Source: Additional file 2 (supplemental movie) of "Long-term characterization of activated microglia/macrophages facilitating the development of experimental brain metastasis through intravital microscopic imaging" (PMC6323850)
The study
The authors film microglia/macrophages (M/Ms) through bilateral cranial windows in living, anaesthetised heterozygous CX3CR1-GFP mice, over three weeks after stereotactic injection of melanoma cells (RFP-B16) or PBS into the brain, and ask what these cells do during experimental brain metastasis.

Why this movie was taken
It is part of the description of M/M movement. Left panel: day 21 after PBS injection (control). Right panel: day 21 after RFP-B16 injection. The side is not printed, but the related analysis is of the injected side. Green: EGFP in M/Ms; red: RFP in melanoma cells; overlap looks yellow. Arrows label tracked M/M somas (cell bodies) and processes; coloured lines are their software-drawn trajectories, with colour coding time. Spinning-disc confocal imaging, 5 s per frame; the printed clocks run from 0:00:00 to about 0:06:45. Played at 100 times real speed. Scale bar 10 µm.

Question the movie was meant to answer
How do the somas and processes of M/Ms move on day 21, and does this differ between PBS-injected and melanoma-injected brain?

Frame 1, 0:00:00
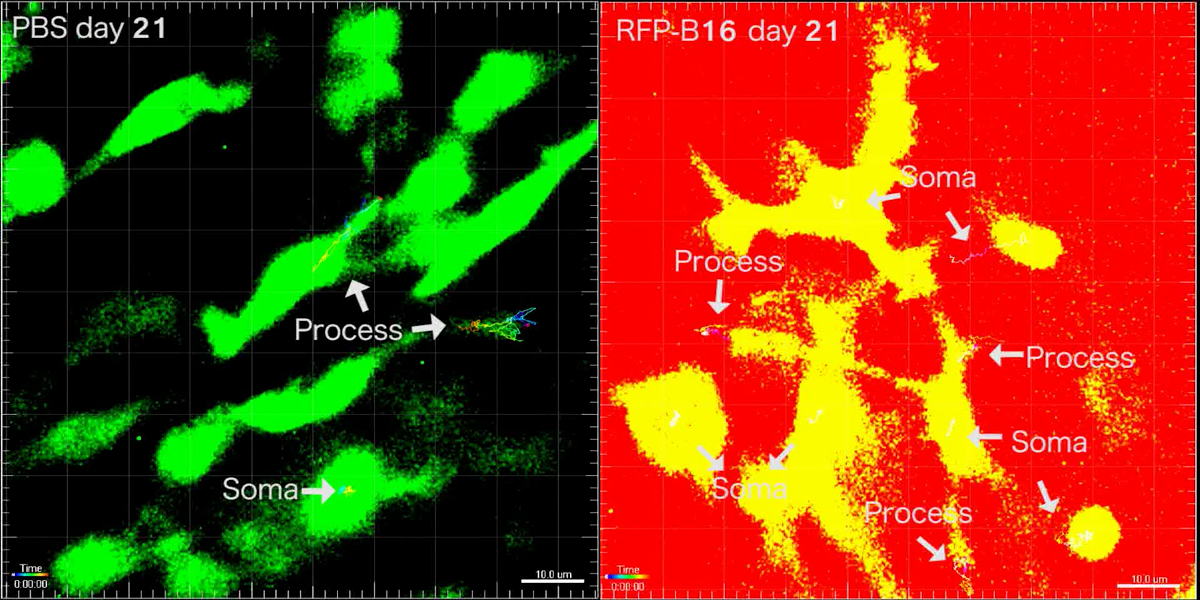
Microglia and macrophages are the brain's resident and recruited phagocytes. CX3CR1-GFP marks both, as well as some monocytes, so EGFP alone cannot separate them here. In healthy cortex, microglial somas mostly stay put while thin, actin-driven processes extend and retract over minutes, sampling the tissue; injury or tumour can make these cells thicken, round up or migrate. The experiment asks whether melanoma, 21 days after injection, changes how somas and processes move.

In the PBS brain, many M/Ms are elongated, roughly 20–30 µm long, lie roughly parallel and carry few, blunt processes. That is not the finely branched resting form; they may be border or perivascular macrophages, or microglia still responding to injection or the window, though the saturated display could also hide fine branches.

In the melanoma brain, RFP fills the field, which suggests dense tumour, but saturation hides individual melanoma cells. The M/Ms are mixed: broad cells with thick arms that touch or overlap, beside compact, rounded cells about 8–10 µm across, perhaps amoeboid microglia or recruited monocytes. Their EGFP overlaps RFP everywhere, so overlap does not show engulfment.

The trajectories are already drawn at time zero, so movement itself has yet to be seen.

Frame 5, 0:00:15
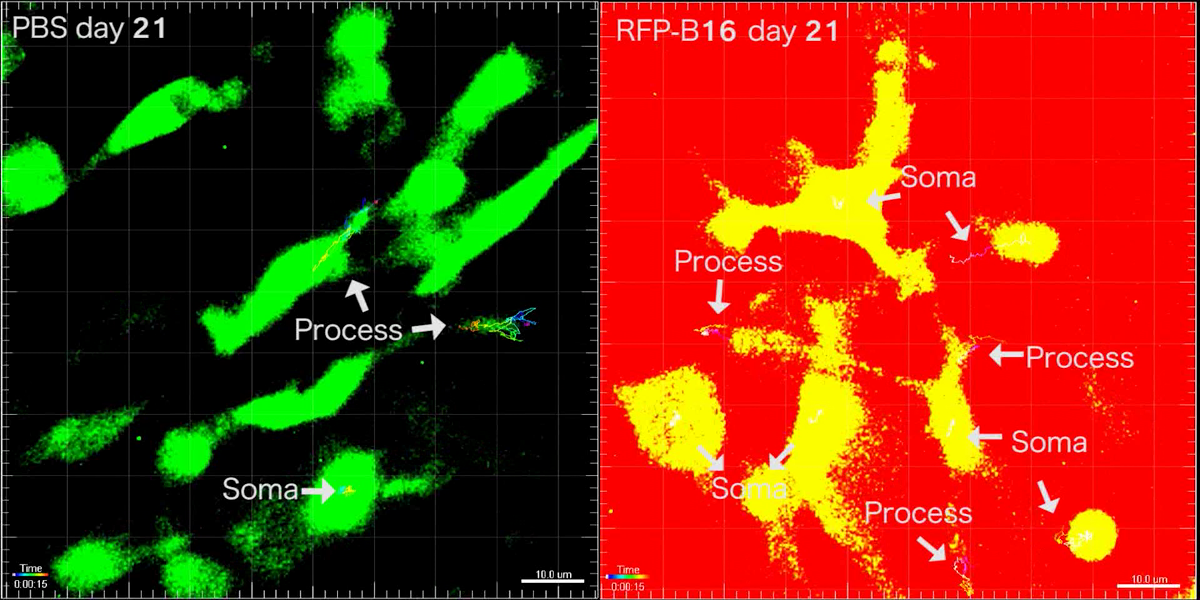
The M/M somas in both brains stay put over these 15 s: none shifts by more than about 1 µm, including the compact, rounded cells beside the melanoma. That is too short a time to tell anchored from migrating cells, since even a cell crawling at several µm per minute would barely move.

The cells look slimmer, but they are probably not retracting. EGFP dims across both fields together: the faintest cells and thin processes fade out first, while bright bodies keep their positions and lose only their blurred margins. Actin-driven withdrawal would act process by process. Roughly four-fifths of the loss falls within the first 5 s, an abrupt step rather than a steady decline, so focus or optics settling as each recording starts is a likelier cause than bleaching.

The dimming also shows that the earlier outlines were inflated by haze. A PBS cell now has a narrow neck joining it to a rounded body, and the central melanoma-side M/M shows more distinct arms, with a thin strand still reaching its neighbour. RFP remains saturated, so the tumour cells' behaviour is still hidden.

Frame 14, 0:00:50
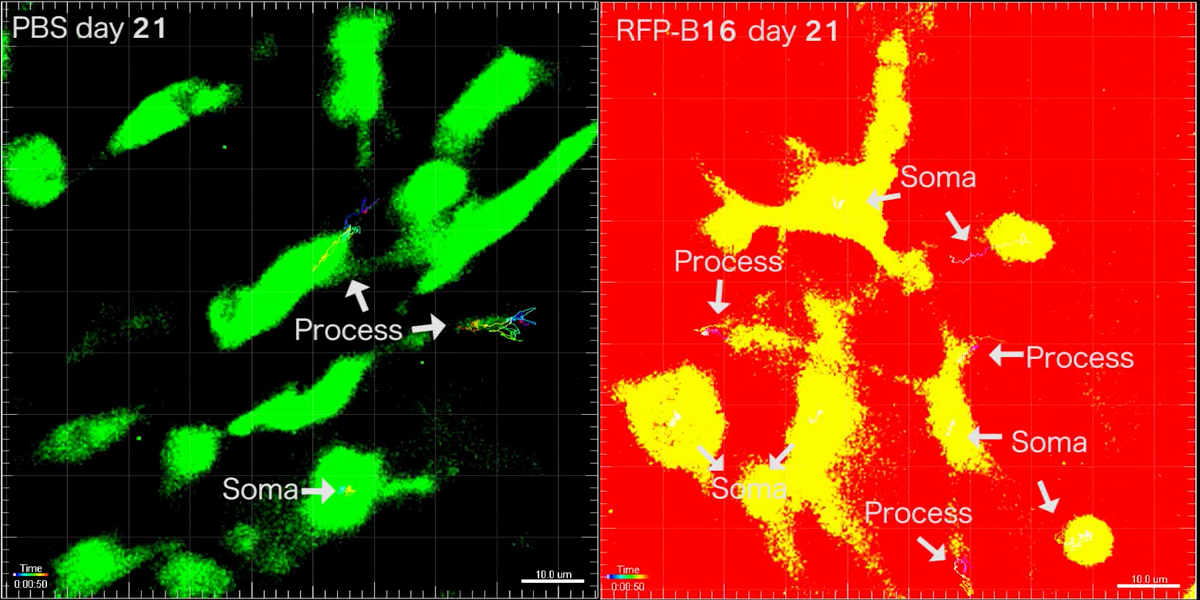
The M/Ms now begin to remodel their processes while most somas stay anchored. EGFP first dims a little further in both fields, then partly recovers, so bleaching does not explain the earlier loss and simultaneous fading needs care. In the PBS brain, the labelled process of the central elongated cell shortens by about 4–5 µm toward its body, mostly in the first 10 s, just as the field reaches its dimmest. Damage-directed microglial processes elsewhere advance at about 2 µm per minute [PMC6513965], so much of this loss may be lost signal rather than withdrawal. The faint bridge to its neighbour appears only as EGFP recovers and is equally uncertain. The cell above, however, lengthens a thin downward process through the dimmest moments, which fits true local outgrowth, probably by actin assembly.

In the melanoma brain, the large branched cell sends out a fine spur from one arm while keeping its body in place, and the strand linking two M/Ms below it fades to fragments. The two compact cells each creep about 1 µm in a consistent direction, roughly 2 µm per minute, while their branched neighbours barely move. That hints that they are motile, probably amoeboid, but the shift is still small.

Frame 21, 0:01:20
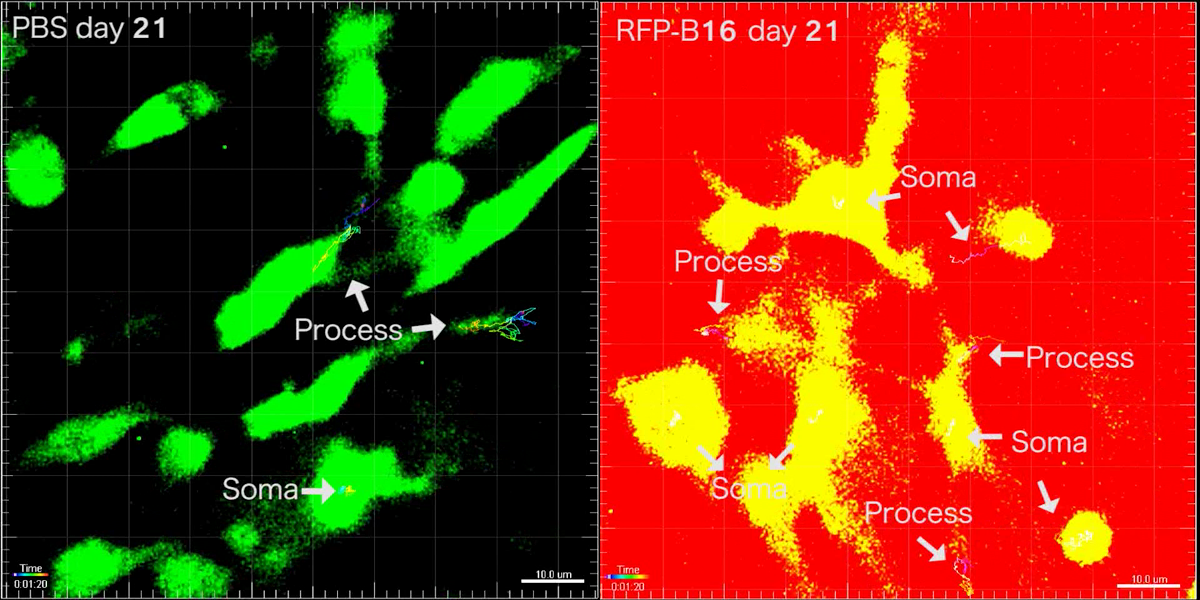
The M/Ms in the PBS brain are reshaping from end to end, with little net movement of the cell bodies. The lower elongated cell blunts its tapered tail and withdraws it about 2–3 µm from the rounded neighbour it had nearly touched. Meanwhile the faint process at its opposite end becomes more continuous toward the labelled process. Loss at one end with gain at the other suggests polarised actin remodelling, probably with myosin contracting the tail, and is hard to explain by bleaching. The upper cell forms a waist and its downward process fills in, while the central cell slims and its bridge stays faint. The labelled soma holds its place.

In the melanoma brain, the large branched M/M thickens its new spur without moving its soma, and the labelled arm below it broadens. The strand between neighbours persists as a dotted line, so its earlier fading was not a lasting break. The upper compact cell rounds up and shifts about 1 µm; the lower one barely moves, so any crawling is intermittent.

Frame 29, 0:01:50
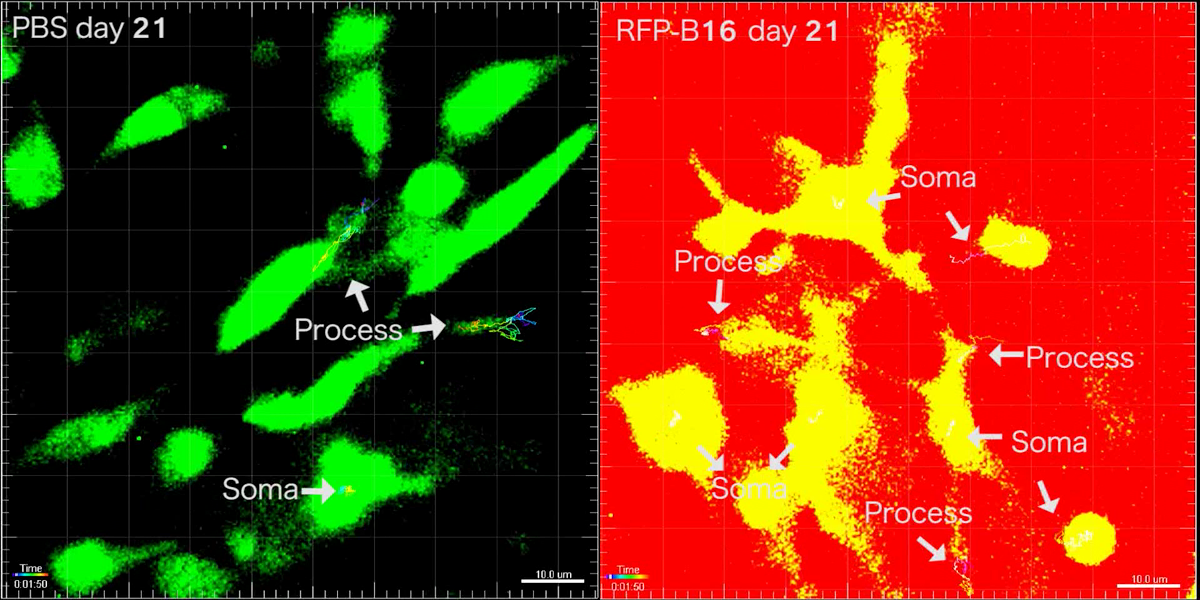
The central M/M in the PBS brain reverses its earlier withdrawal and regrows the labelled process along nearly the same path. A faint tip appears first, then widens into a ragged, partly looped end about 4–5 µm beyond the body. The bridge below it becomes more continuous. The upper cell pushes its body about 2–3 µm down into its own downward process, whose tip holds still, so cytoplasm is probably flowing into the process rather than the process withdrawing. New growth in one cell beside a fixed tip in its neighbour argues against a uniform focus shift. It fits local actin-driven growth, probably surveillance-like probing, although the dim tip could partly be swinging into the optical plane. The labelled soma stays in place.

In the melanoma brain, the upper compact M/M changes from round to oval. Its front fills a formerly faint edge and advances about 2–3 µm along the drawn track, while its rear hardly follows. This is probably the protrusive phase of amoeboid crawling, before the rear contracts. The lower compact cell barely moves. The branched M/M keeps its soma anchored as its spur becomes sharper and slightly longer.

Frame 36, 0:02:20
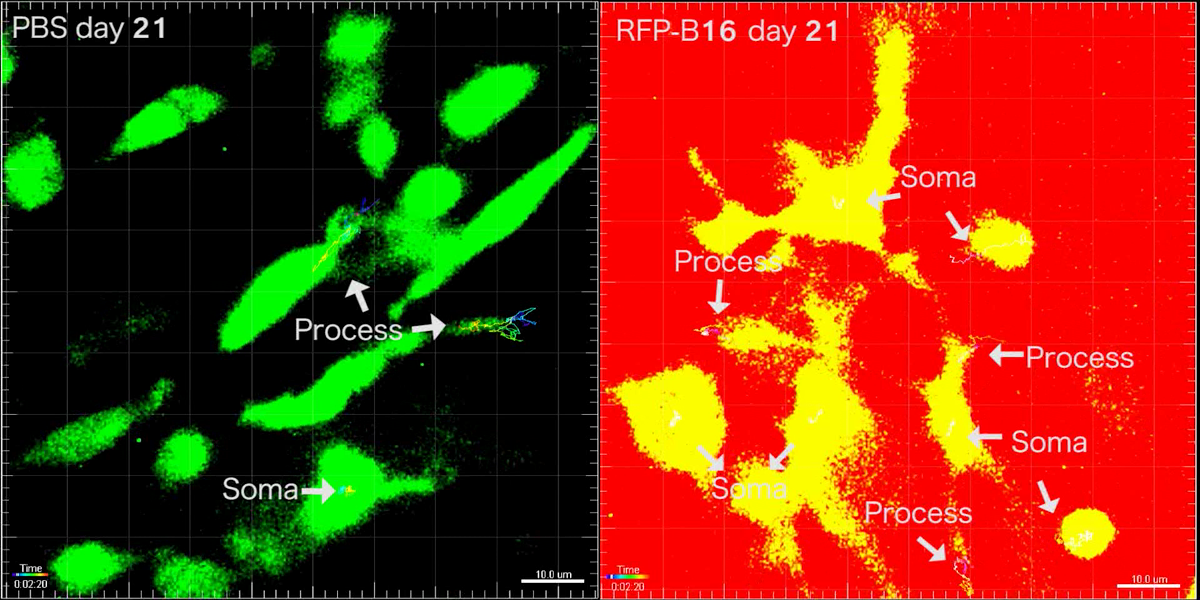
The upper compact M/M in the melanoma brain completes a crawling step. Its rear now pulls in by about 3 µm and its front gains about 2 µm toward the branched M/M, so the oval cell rounds up again. Front first, then rear, supports the earlier amoeboid reading, probably with actin pushing the front and myosin contracting the rear. The lower compact cell barely shifts. The branched M/M keeps its soma anchored, but its arm nearest the crawling cell thins at the root, leaving a separate-looking distal patch. The arm is probably still joined by a neck too thin or too deep to detect.

In the PBS brain, the central M/M consolidates its regrown process into a bright knob continuous with the body, while the diffuse bridge fades. Its long neighbour strengthens a short spur, and the upper cell's lower lobe fills near its tip as the region behind dims, perhaps cytoplasm moving forward. The labelled soma stays in place.

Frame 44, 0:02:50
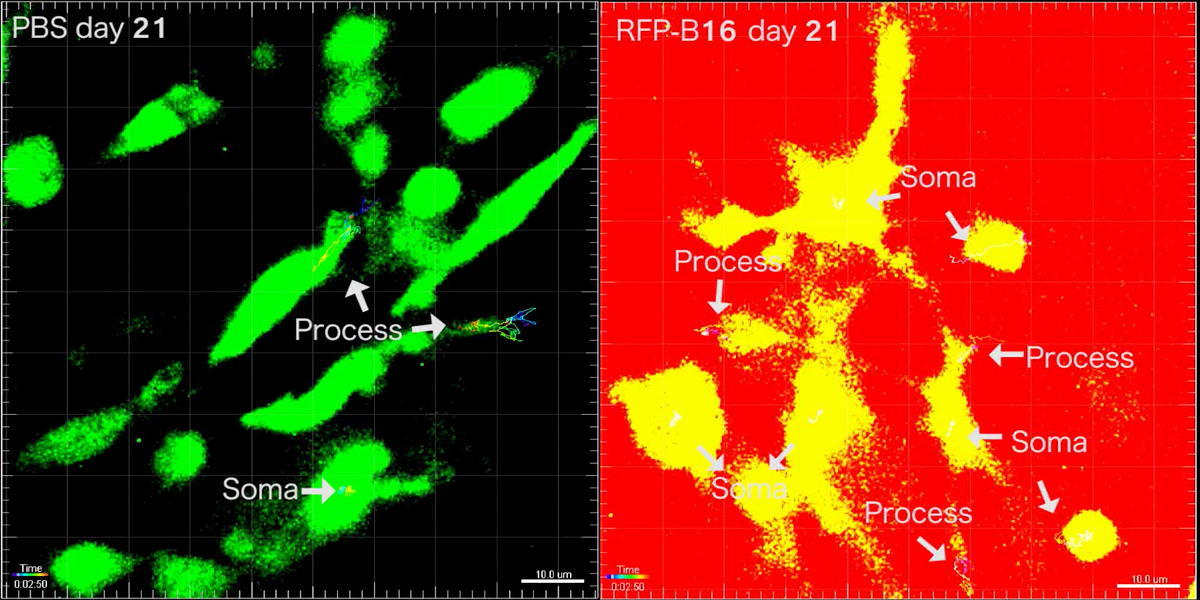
The upper compact M/M in the melanoma brain keeps creeping after its crawling step, but only by about 1 µm. Front and rear now advance together toward the branched M/M, so its displacement persists in one direction while its speed varies. The lower compact cell stays nearly still. The branched M/M keeps its soma anchored but loses most of its spur within about 20 s. Faint fragments persist near the old tip, so the shaft probably thinned or tilted out of focus; simple withdrawal would remove the tip first. Its arm nearest the crawling cell refills at the root, supporting the earlier idea that the distal patch was never detached.

In the PBS brain, the central M/M slims and tapers its regrown knob while extending its opposite tip by about 2 µm. This suggests redistribution along the cell without soma migration. Its long neighbour thickens its spur, while the lower elongated cell pinches near the labelled process. The labelled soma barely shifts, although a notch now separates its upper lobe from its side arm.

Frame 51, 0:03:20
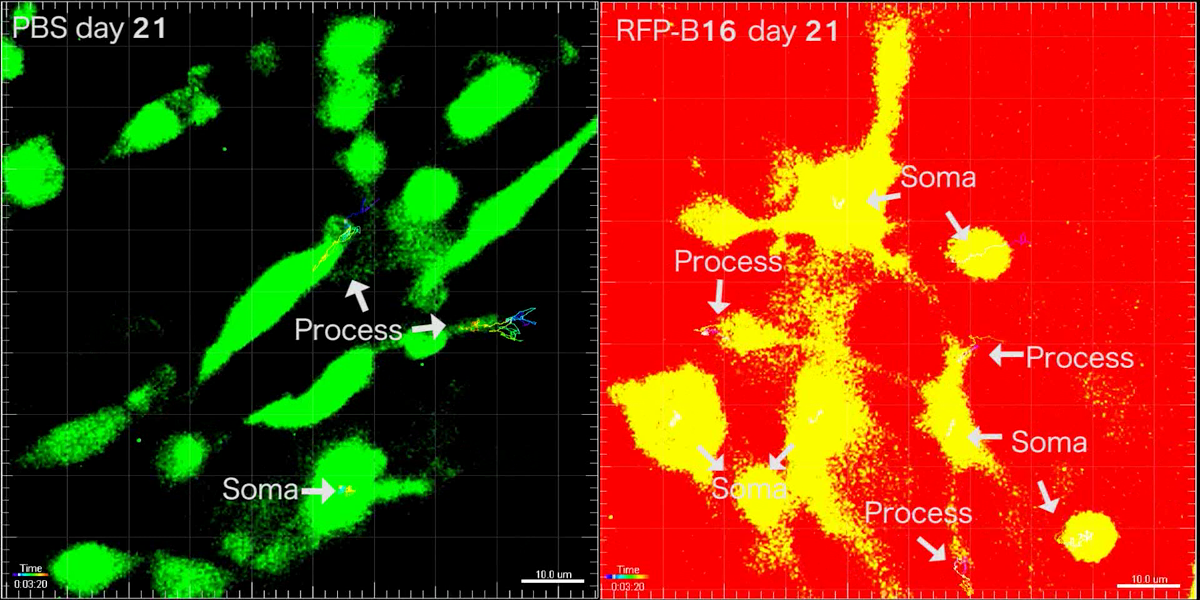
The upper compact M/M in the melanoma brain speeds up again, moving about 2.5–3 µm toward the branched M/M in 30 s (roughly 5 µm per minute). Front and rear now advance together with little stretching, so the cell glides rather than repeating the earlier stretch-and-contract step; protrusion and rear contraction are probably better coupled. The lower compact cell stays in place, so the surrounding tumour does not make every rounded cell migrate. The branched M/M keeps its soma anchored while its left-hand arm narrows to a neck behind a swollen end, suggesting cytoplasm redistributes within the arm.

In the PBS brain, the central M/M steadily extends the tip opposite its labelled process by another 2–3 µm as its body slims, strengthening the case for redistribution. Its long neighbour reverses, withdrawing and dimming its lower end. The lower elongated cell deepens its pinch, leaving a rounded bulb on a faint strand. The labelled soma stays put and its notch largely fills, so that change was reversible.

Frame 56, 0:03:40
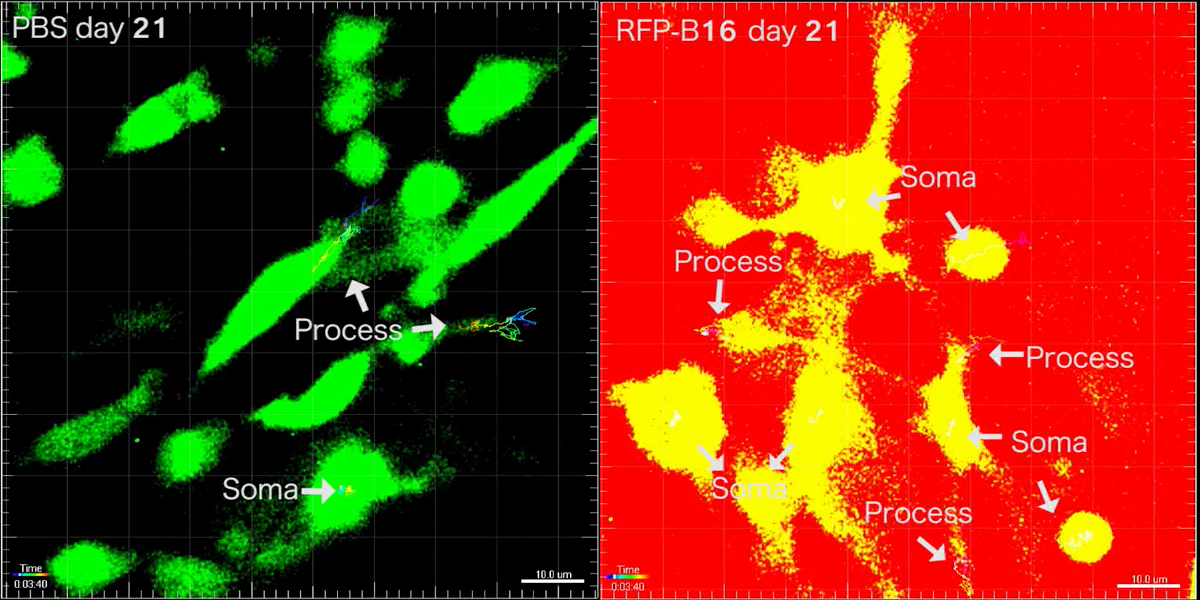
The crawling upper compact M/M in the melanoma brain pauses after its fast glide, shifting by less than about 1 µm, so its migration alternates between runs and stops. The lower compact cell shifts by no more than about 1 µm. The branched M/M loses the faint outer part of its arm nearest the crawling cell while the base rounds into a bright knob, which suggests that cytoplasm is drawn back toward an anchored soma. A small faint patch appears above the lower compact cell, perhaps a process tip entering the optical plane.

In the PBS brain, the central M/M's labelled process fades and narrows at its tip while the bridge beside it fills in again toward the long neighbour, whose lower end also brightens. Growth has probably moved to another site, though contact between the two cells is unproven. The opposite tip stops extending and pulls back slightly. The lower elongated cell's bulb draws about 2 µm toward its body as the labelled process beyond it dims. The labelled soma stays anchored.

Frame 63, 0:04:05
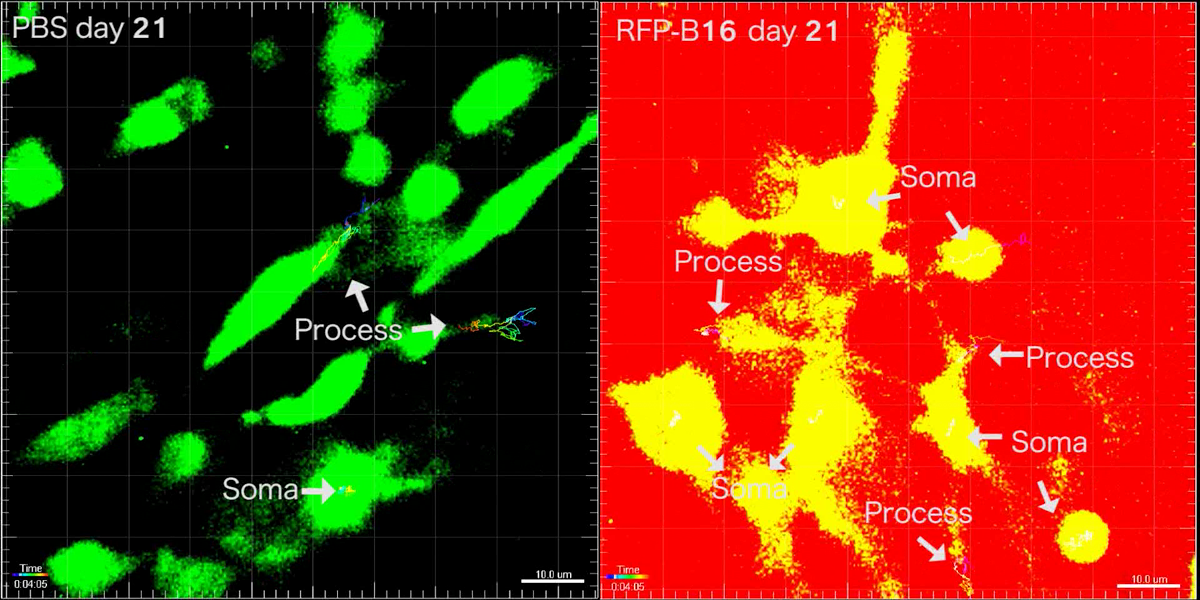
The upper compact M/M in the melanoma brain resumes crawling after its pause, moving about 1–1.5 µm toward the branched M/M with front and rear shifting together. Its direction has persisted through each stop, which suggests that polarity outlasts the pauses. The lower compact cell barely moves, but the faint patch above it persists and lengthens toward it, so it is probably a real process, though its owner is unclear. The branched M/M keeps its soma anchored and its left-hand arm ends in a rounder swelling behind a neck.

In the PBS brain, the lower elongated cell reverses its tail withdrawal: the tip pushes out about 1.5–2 µm, then narrows behind itself into a small bead still joined to the body, probably through local protrusion followed by cortical constriction. The central M/M's bridge fades again, mostly in the last 5 s, while its long neighbour sharpens to a taper. This gives no support for a stable contact, although a focus change could contribute. The labelled soma stays put.

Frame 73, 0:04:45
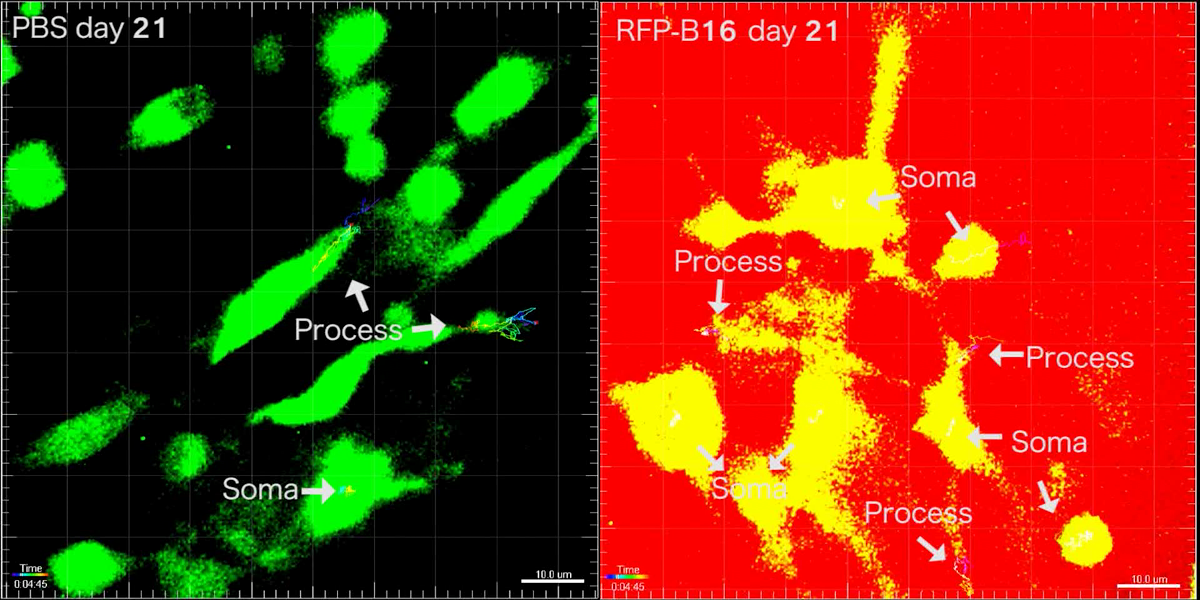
The lower elongated M/M in the PBS brain reloads its labelled process. Its pinched neck refills, so body and bulb become one continuous arm, and a bright knob then appears about 5 µm farther along the process as the bead on its tail is reabsorbed. Cytoplasm is probably moving forward, so the constriction was reversible. The central M/M regrows its labelled tip by about 2 µm and draws its opposite end in slightly. Its long neighbour briefly extends a diffuse strand toward the lower cell, then loses it and ends shorter, again without a lasting contact. The labelled soma stays put.

In the melanoma brain, the upper compact M/M nearly stops but changes from round to wedge-shaped, pushing out a low corner on the side facing the branched M/M. This may be a new protrusive phase, but the body has yet to follow. The branched M/M extends its nearest arm downward by about 3 µm as a faint, ragged tip, reversing its earlier withdrawal while its soma stays anchored. The lower compact cell only jitters.

